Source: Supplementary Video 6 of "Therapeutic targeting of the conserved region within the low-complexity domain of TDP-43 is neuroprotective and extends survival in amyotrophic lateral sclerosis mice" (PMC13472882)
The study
The authors examine a conserved segment in the low-complexity domain of TDP-43, using deletion mutants and a small molecule in cells, neurons and mice, and ask how it relates to toxicity, liquid-like condensates and mitochondria.

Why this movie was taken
It is one of a set pairing TDP-43 with different organelles in living cells. The cells (HEK293 according to the text; the caption says only "cells") are transfected with EGFP–TDP-43ΔNLS, a human TDP-43 with an inactivated nuclear localization signal, which promotes its accumulation in the cytoplasm (green; compact bright spots are called condensates). Mitochondria are labelled with MitoTracker (shown in purple). The caption mentions no drug or stress. Single panel, live confocal imaging; a white rectangle marks a region chosen by the authors. Scale bar 5 µm. Methods give one image every 1.76 s for 5 min for this type of imaging; no clock is printed, so the interval for this file is unconfirmed. Playback is six frames per second.

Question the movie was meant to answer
How do cytoplasmic TDP-43 condensates and mitochondria behave relative to each other over time?

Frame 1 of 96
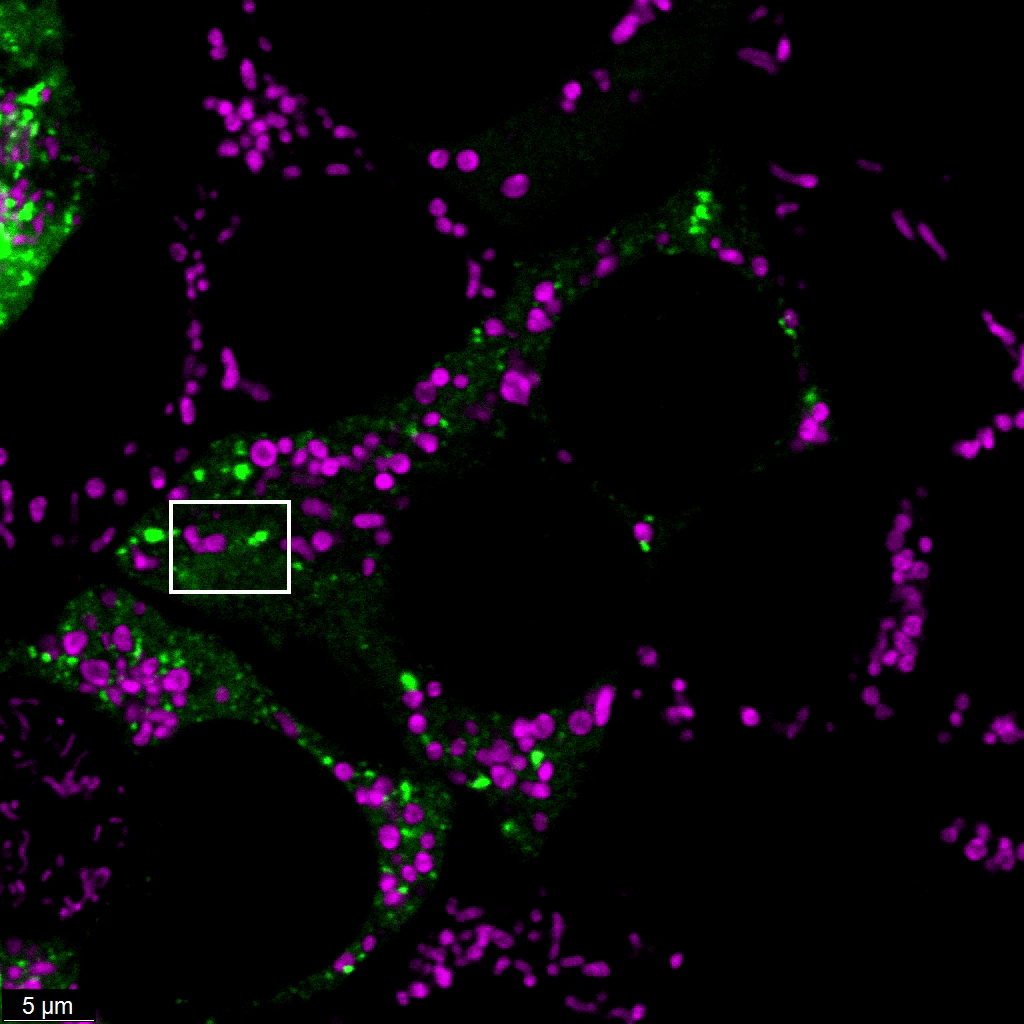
TDP-43 is an RNA-binding protein that normally works mostly in the nucleus, on splicing and RNA stability, while shuttling to the cytoplasm. Its low-complexity domain makes weak, multivalent contacts that let it condense into droplets, and in ALS it is lost from the nucleus and aggregates in the cytoplasm. Here the disabled import signal traps EGFP–TDP-43 in the cytoplasm, and the movie asks whether its condensates meet, hold or ignore mitochondria, which normally move, fuse and divide.

The transfected cells already hold two TDP-43 pools: a dilute haze through the cytoplasm and compact condensates, mostly under about 1 µm. The large rounded areas with almost no signal are probably nuclei, consistent with failed import. Some condensates abut mitochondria, including a pair flanking a single mitochondrion in a thin strip of cytoplasm beside a nucleus, but others stand alone. In the boxed region, about 1.2 µm of cytoplasm separates the edge of a bent mitochondrion from an irregular condensate. One optical section of crowded cytoplasm cannot separate tethering from chance.

Mitochondria in expressing cells are mostly round and some look swollen, with dimmer centres. TDP-43 toxicity could cause this, but several cells without detectable TDP-43 also have short or round mitochondria, so transfection, dye or light stress remain possible.

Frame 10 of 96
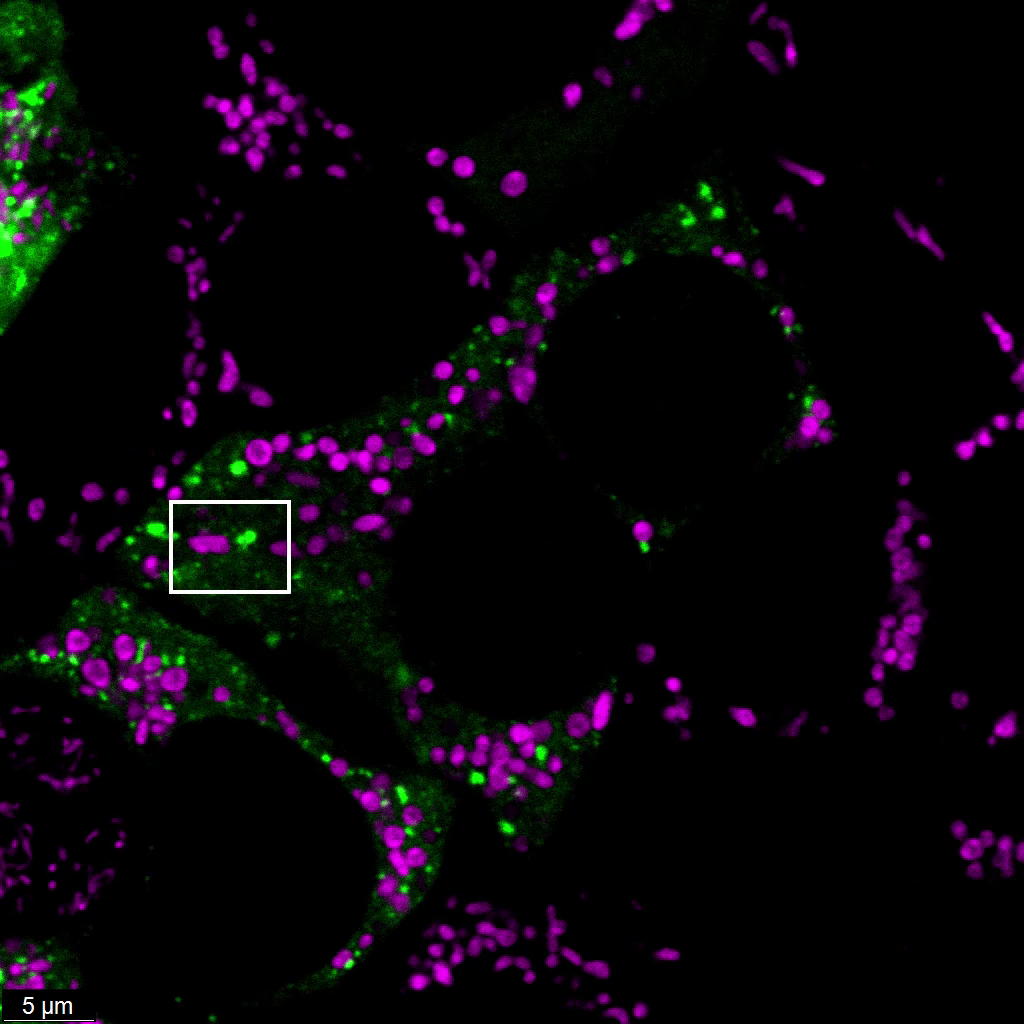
The condensates stay mobile and change neighbours without a general collapse onto mitochondria. In the boxed region, the bent mitochondrion straightens into a rod while the condensate shifts about 0.65 µm toward it, narrowing their edge-to-edge gap from 1.2 µm to about 0.4 µm. The gap narrows, reopens and narrows again on the way, so this is not a steady approach. They are not yet touching, and cytoplasmic jostling or cytoskeletal pulling could explain the approach as well as attraction could.

Elsewhere, clustered condensates above a nucleus separate into three main bodies, so nearness does not guarantee fusion. Of the two condensates flanking the mitochondrion in the thin strip, one remains against it while the other fades to a diffuse patch. A bright condensate in the lower part of the boxed cell also fades, and the two mitochondria just beneath it dim at the same time while a third beside them stays bright. Shared dimming favours this small group leaving the optical section over TDP-43 dissolving. Mitochondria remain mostly round, with no clear change in swelling.

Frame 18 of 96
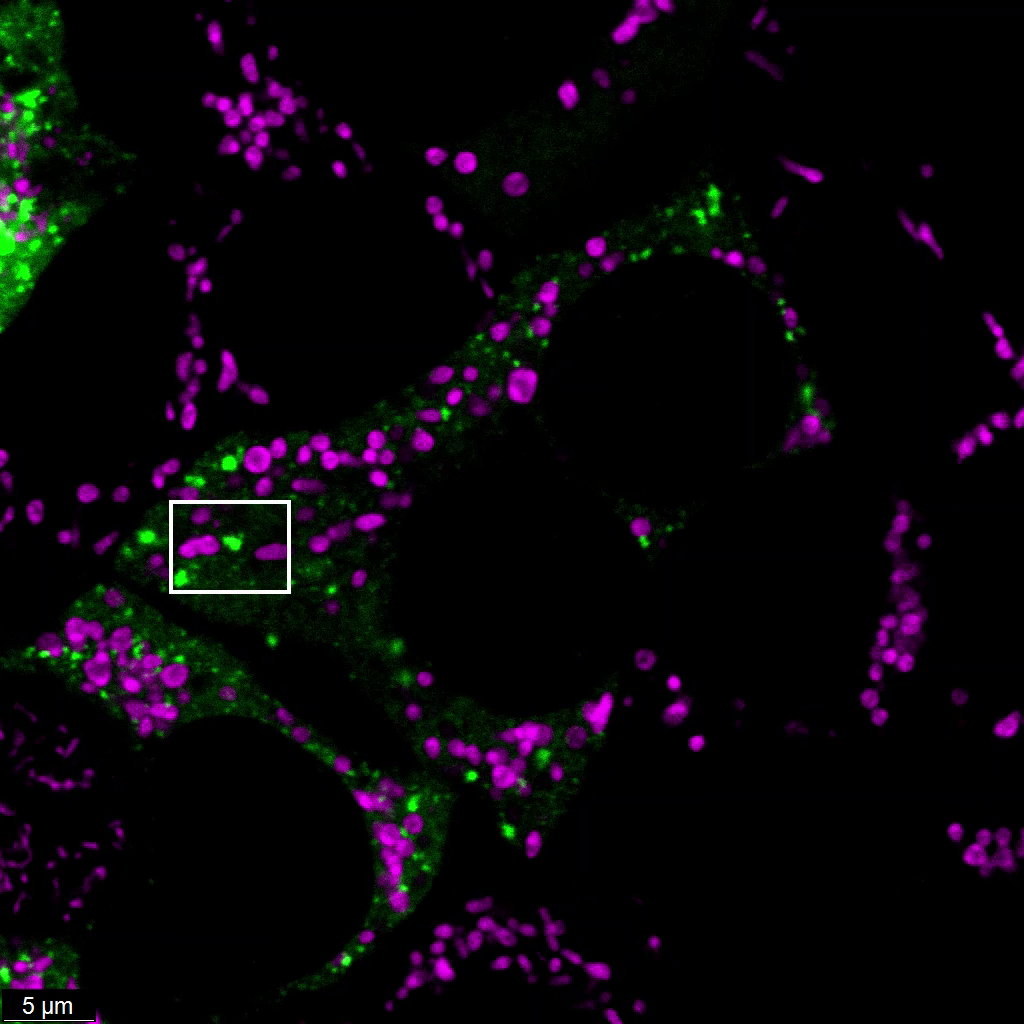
The boxed condensate and mitochondrion first come within the resolution limit of each other during this interval: around frames 13–16 their edges meet, and by its end a gap of about 0.2 µm has reopened. Close apposition is therefore plausible, but a physical link is not shown. The mitochondrion tilts and shortens in view, then extends again into a lobed rod, while the condensate stays by its end and changes outline. Both shift about half a micrometre or more toward the cell's edge. A second mitochondrion behind them and nearby condensates shift the same way, so local cytoplasmic flow or cytoskeletal pulling probably carries much of the group. Their shared travel alone is weak evidence for tethering.

Near the edge of the box, a diffuse TDP-43 patch becomes a compact condensate, through coalescence or movement into the optical section. The separated condensates above the nucleus draw together again, making their earlier separation look reversible. The condensate in the thin strip still abuts its mitochondrion, a longer-lasting association. Mitochondria remain mostly round.

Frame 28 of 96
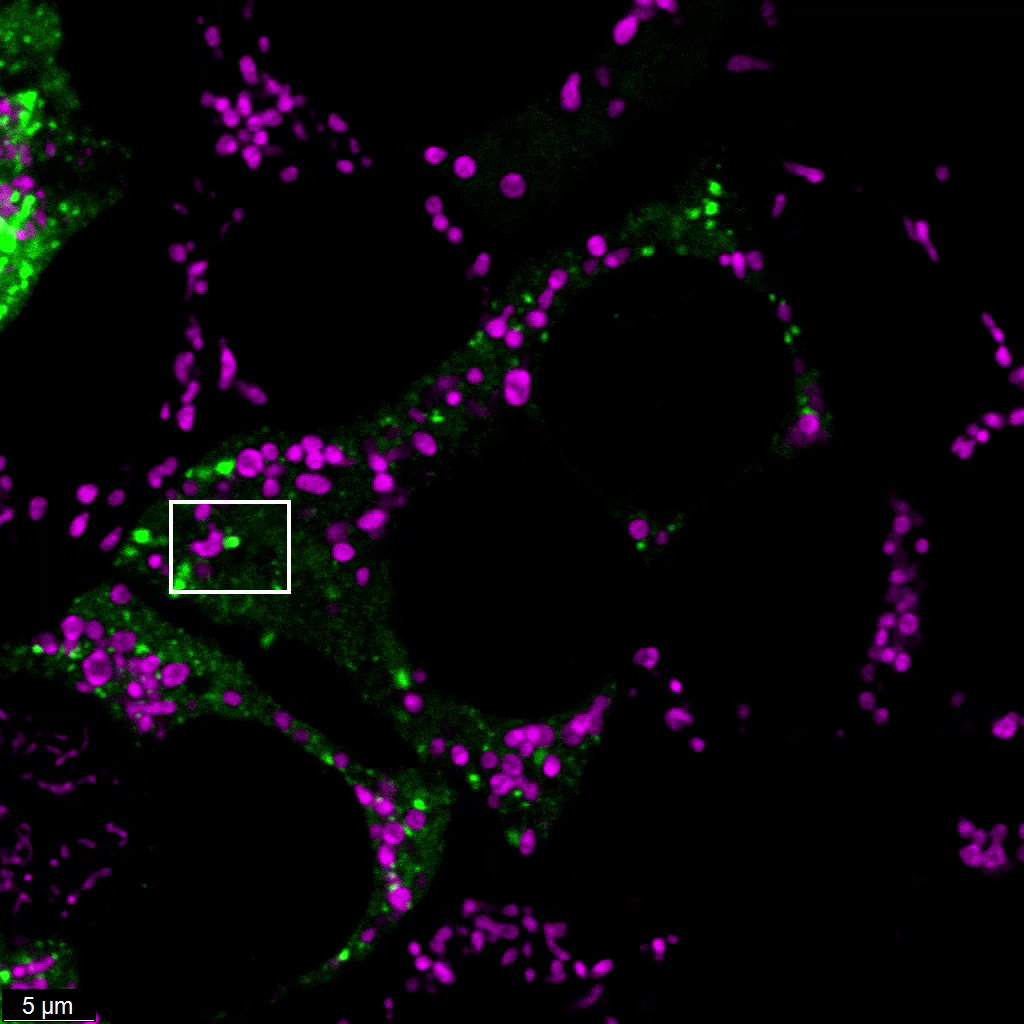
The boxed condensate meets the mitochondrion again and this time stays: the gap closes to the resolution limit from about frame 23 while the mitochondrion bends into a hook, with the condensate at one end. The condensate barely moves overall, and its irregular outline becomes a smooth oval, as a liquid droplet under surface tension would, though rotation or a changing optical section could look the same.

The second mitochondrion gives a useful comparison. It tilts, slides roughly 4 µm past the condensate toward the hooked one, then dims, probably slipping out of the section. The condensate does not follow. Local flow therefore no longer explains all the motion, and this condensate's association with one mitochondrion looks more selective, though motor transport of the other could also explain the difference.

Near the top of this cell, another condensate stays beside a swollen mitochondrion as both shift slightly, and it lengthens toward a neighbouring condensate. The cluster above the other nucleus resolves into separate round bodies again, so its contacts still have not produced lasting fusion.

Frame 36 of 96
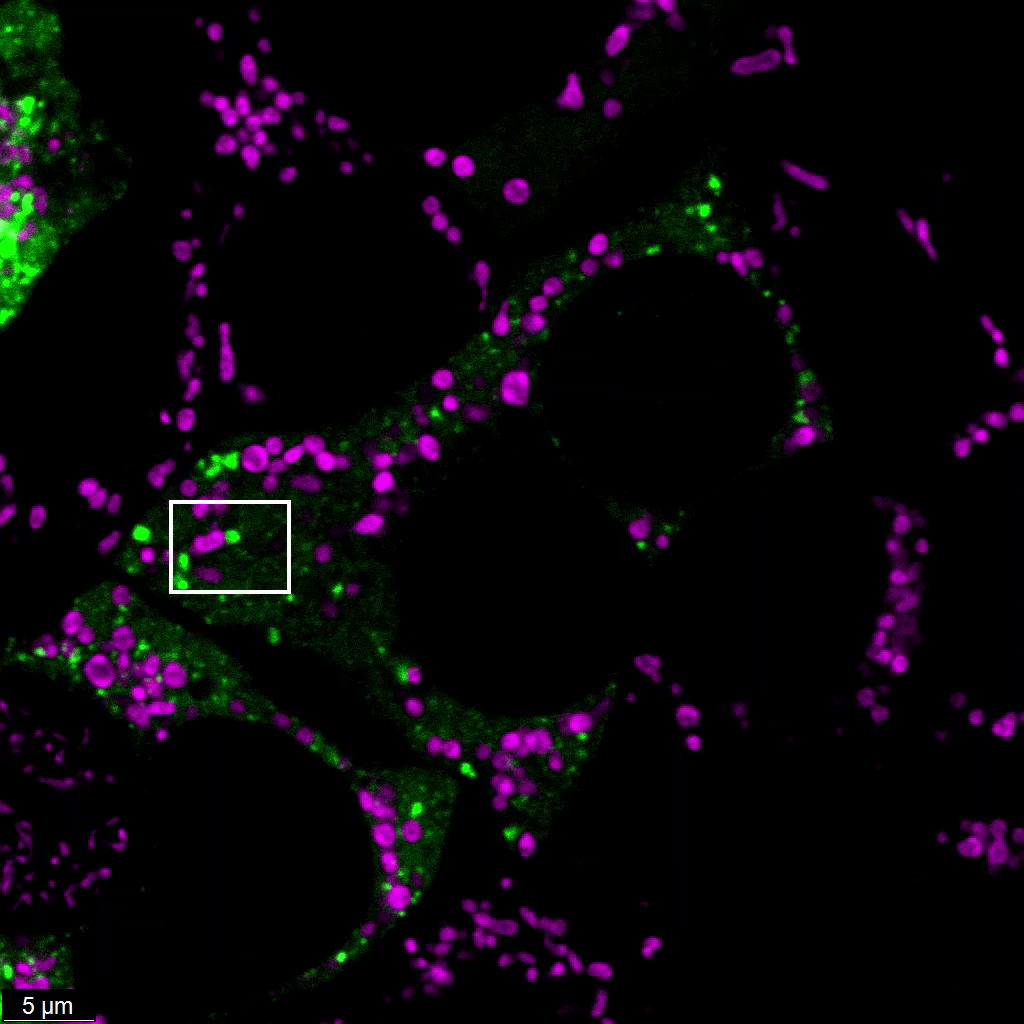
The boxed condensate stays against the end of the mitochondrion while that mitochondrion remodels, from a hook through a steeply tilted, compact shape to a nearly straight rod. Contact never opens beyond what confocal imaging can resolve, and the condensate becomes almost circular. Because the condensate shifts only about 0.3 µm while its partner swings, shared drift explains this pairing less well than before. A weak or intermittent adhesion is plausible, but crowding could also keep them together, and the bending itself needs only cytoskeletal forces or membrane tension.

Other pairings persist too: the condensate in the thin strip still abuts its mitochondrion, and a mitochondrion below the box moves against a condensate that had been slightly apart. Near the top of the boxed cell, TDP-43 stretches into a lobed chain that still meets the swollen mitochondrion. At the box's edge, an irregular patch elongates and resolves into two bodies. These larger assemblies deform and rearrange without rounding into one drop, so clustering still outpaces visible fusion. Mitochondrial swelling has not clearly changed.

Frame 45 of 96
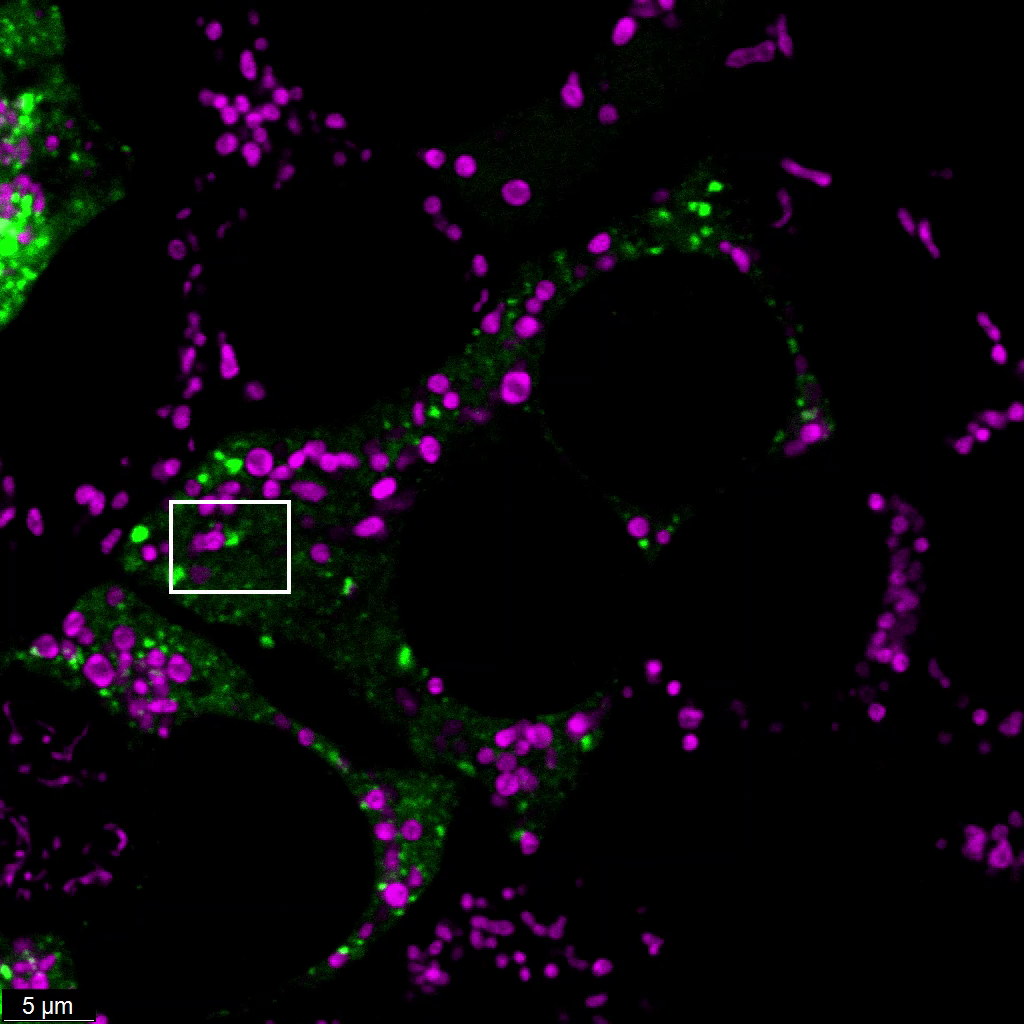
Condensate–mitochondrion contacts now prove both persistent and reversible within one cell. The boxed condensate stays at the same end of its mitochondrion, which compacts and becomes lobed again. A round mitochondrial body appears briefly at the opposite end, but fission or fusion cannot be told from a lobe tilting through the optical section. This strengthens the case for a lasting association, though not for a specific tether.

Lower in this cell, a mitochondrion that had abutted a condensate moves away, leaving their centres roughly 2 µm apart. The condensate dims, then reappears bright and elongated without following, so any adhesion there was weak enough to break, or the two were only neighbours.

The TDP-43 chain near the swollen mitochondrion breaks into separate bodies, one still beside it. The boxed condensate also turns irregular again, so its earlier smooth oval is weaker evidence of liquid rounding than I suggested. Mitochondrial swelling has not clearly changed.

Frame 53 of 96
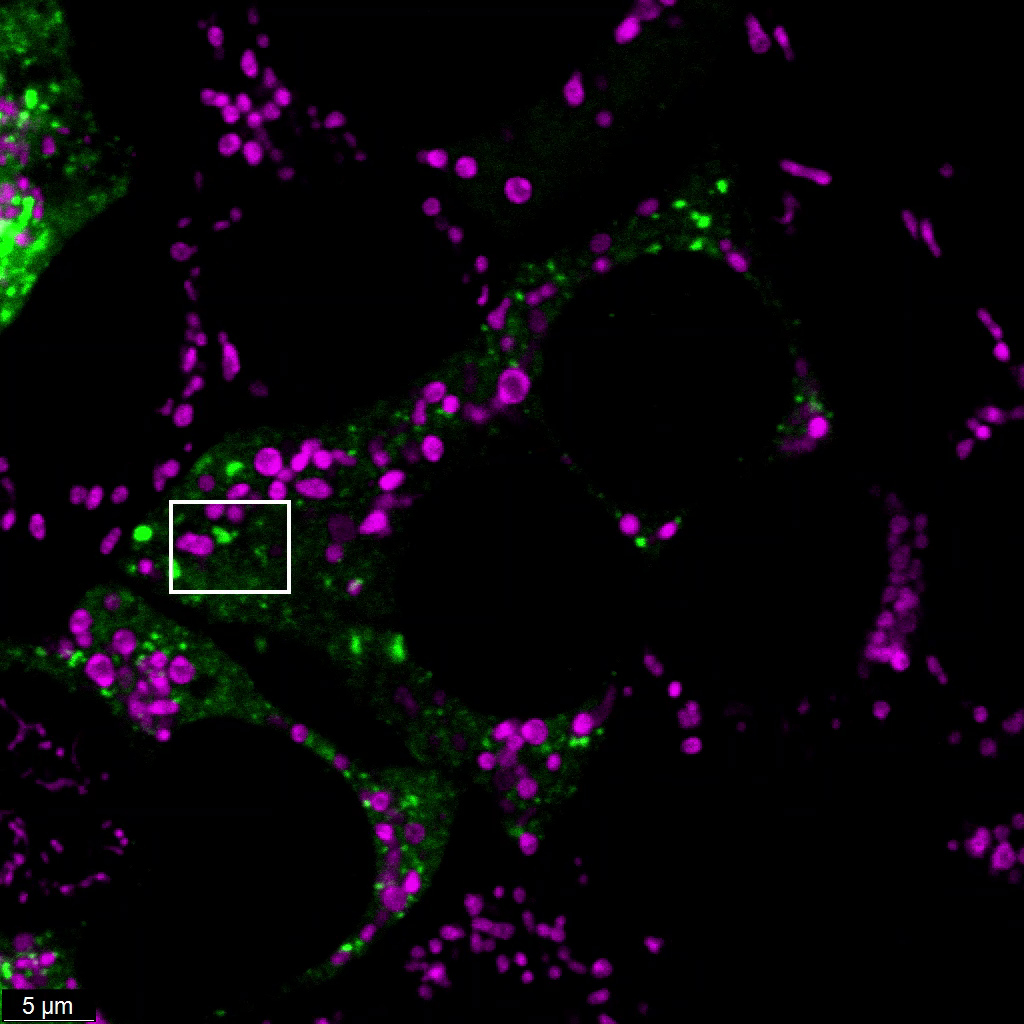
The boxed pair is now tested by the mitochondrion moving: it changes from a lobed rod to a plumper oval and shifts about 0.8 µm toward the cell's edge. The condensate moves the same way by about 0.5 µm; contact holds until about frame 50, then a gap of about 0.3 µm opens and narrows only to about 0.2 µm. This partial following fits a loose or elastic adhesion, but local drift could also carry both.

Near the top of this cell, the swollen mitochondrion slides about half a micrometre away from its neighbouring condensate, which stays put. That earlier long-lasting pairing was therefore separable.

Lower down, a small mitochondrion that was already touching an elongated condensate comes to overlap it and stays with it for the rest of this interval. The combined signal means close apposition or stacking in depth, not TDP-43 entry into the mitochondrion. Nearby, a diffuse TDP-43 patch sharpens about 2 µm from an existing condensate with no mitochondrion obviously beside it. Whether it condensed there or entered the optical section, condensates can evidently stand without a mitochondrial partner.

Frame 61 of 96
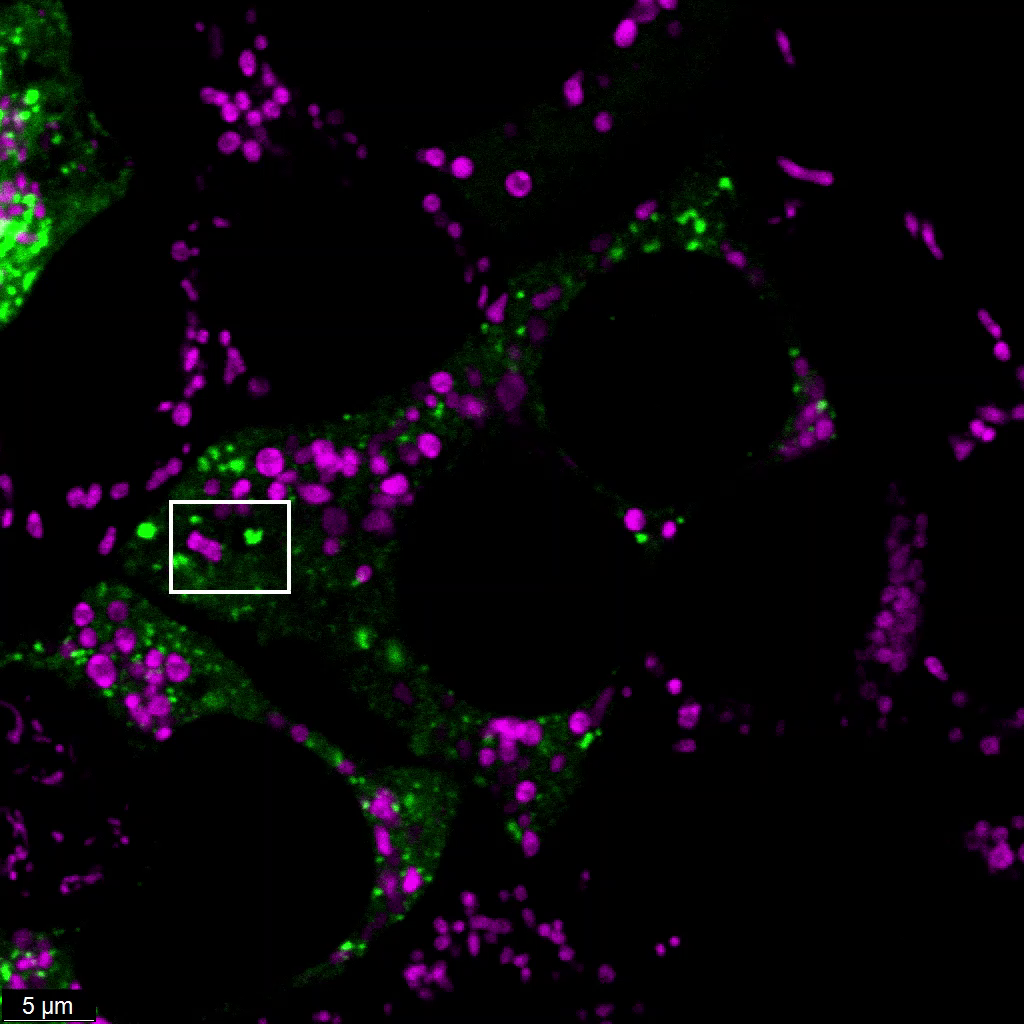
The boxed condensate now detaches from its mitochondrion, ending their long association. TDP-43 shifts roughly 1.7 µm away from the cell's edge, about half of it in a single step at the start, while the mitochondrion follows by only about half a micrometre, opening a gap of about 1.3 µm. The condensate leaves no visible strand or residue and stays irregular, so any adhesion was probably weak and broke cleanly; diffusion or cytoskeletal pulling could supply the motion. The elastic adhesion I suggested earlier now looks less likely. The mitochondrion takes on a two-lobed shape with a waist, but does not divide. A small condensate appears close beside it, newly formed or from another depth.

In contrast, the mitochondrion overlapping a condensate lower in this cell shifts nearly 1 µm with TDP-43 still at its side, and the thin-strip pair also persists. Contact lifetimes therefore vary widely.

Farther along the same cell, a swollen mitochondrion loses more than half of its MitoTracker signal within seconds yet keeps a broad, rounded outline. This dye accumulates according to membrane potential, so depolarization is a candidate, although movement in depth could contribute. No large condensate sits beside it.

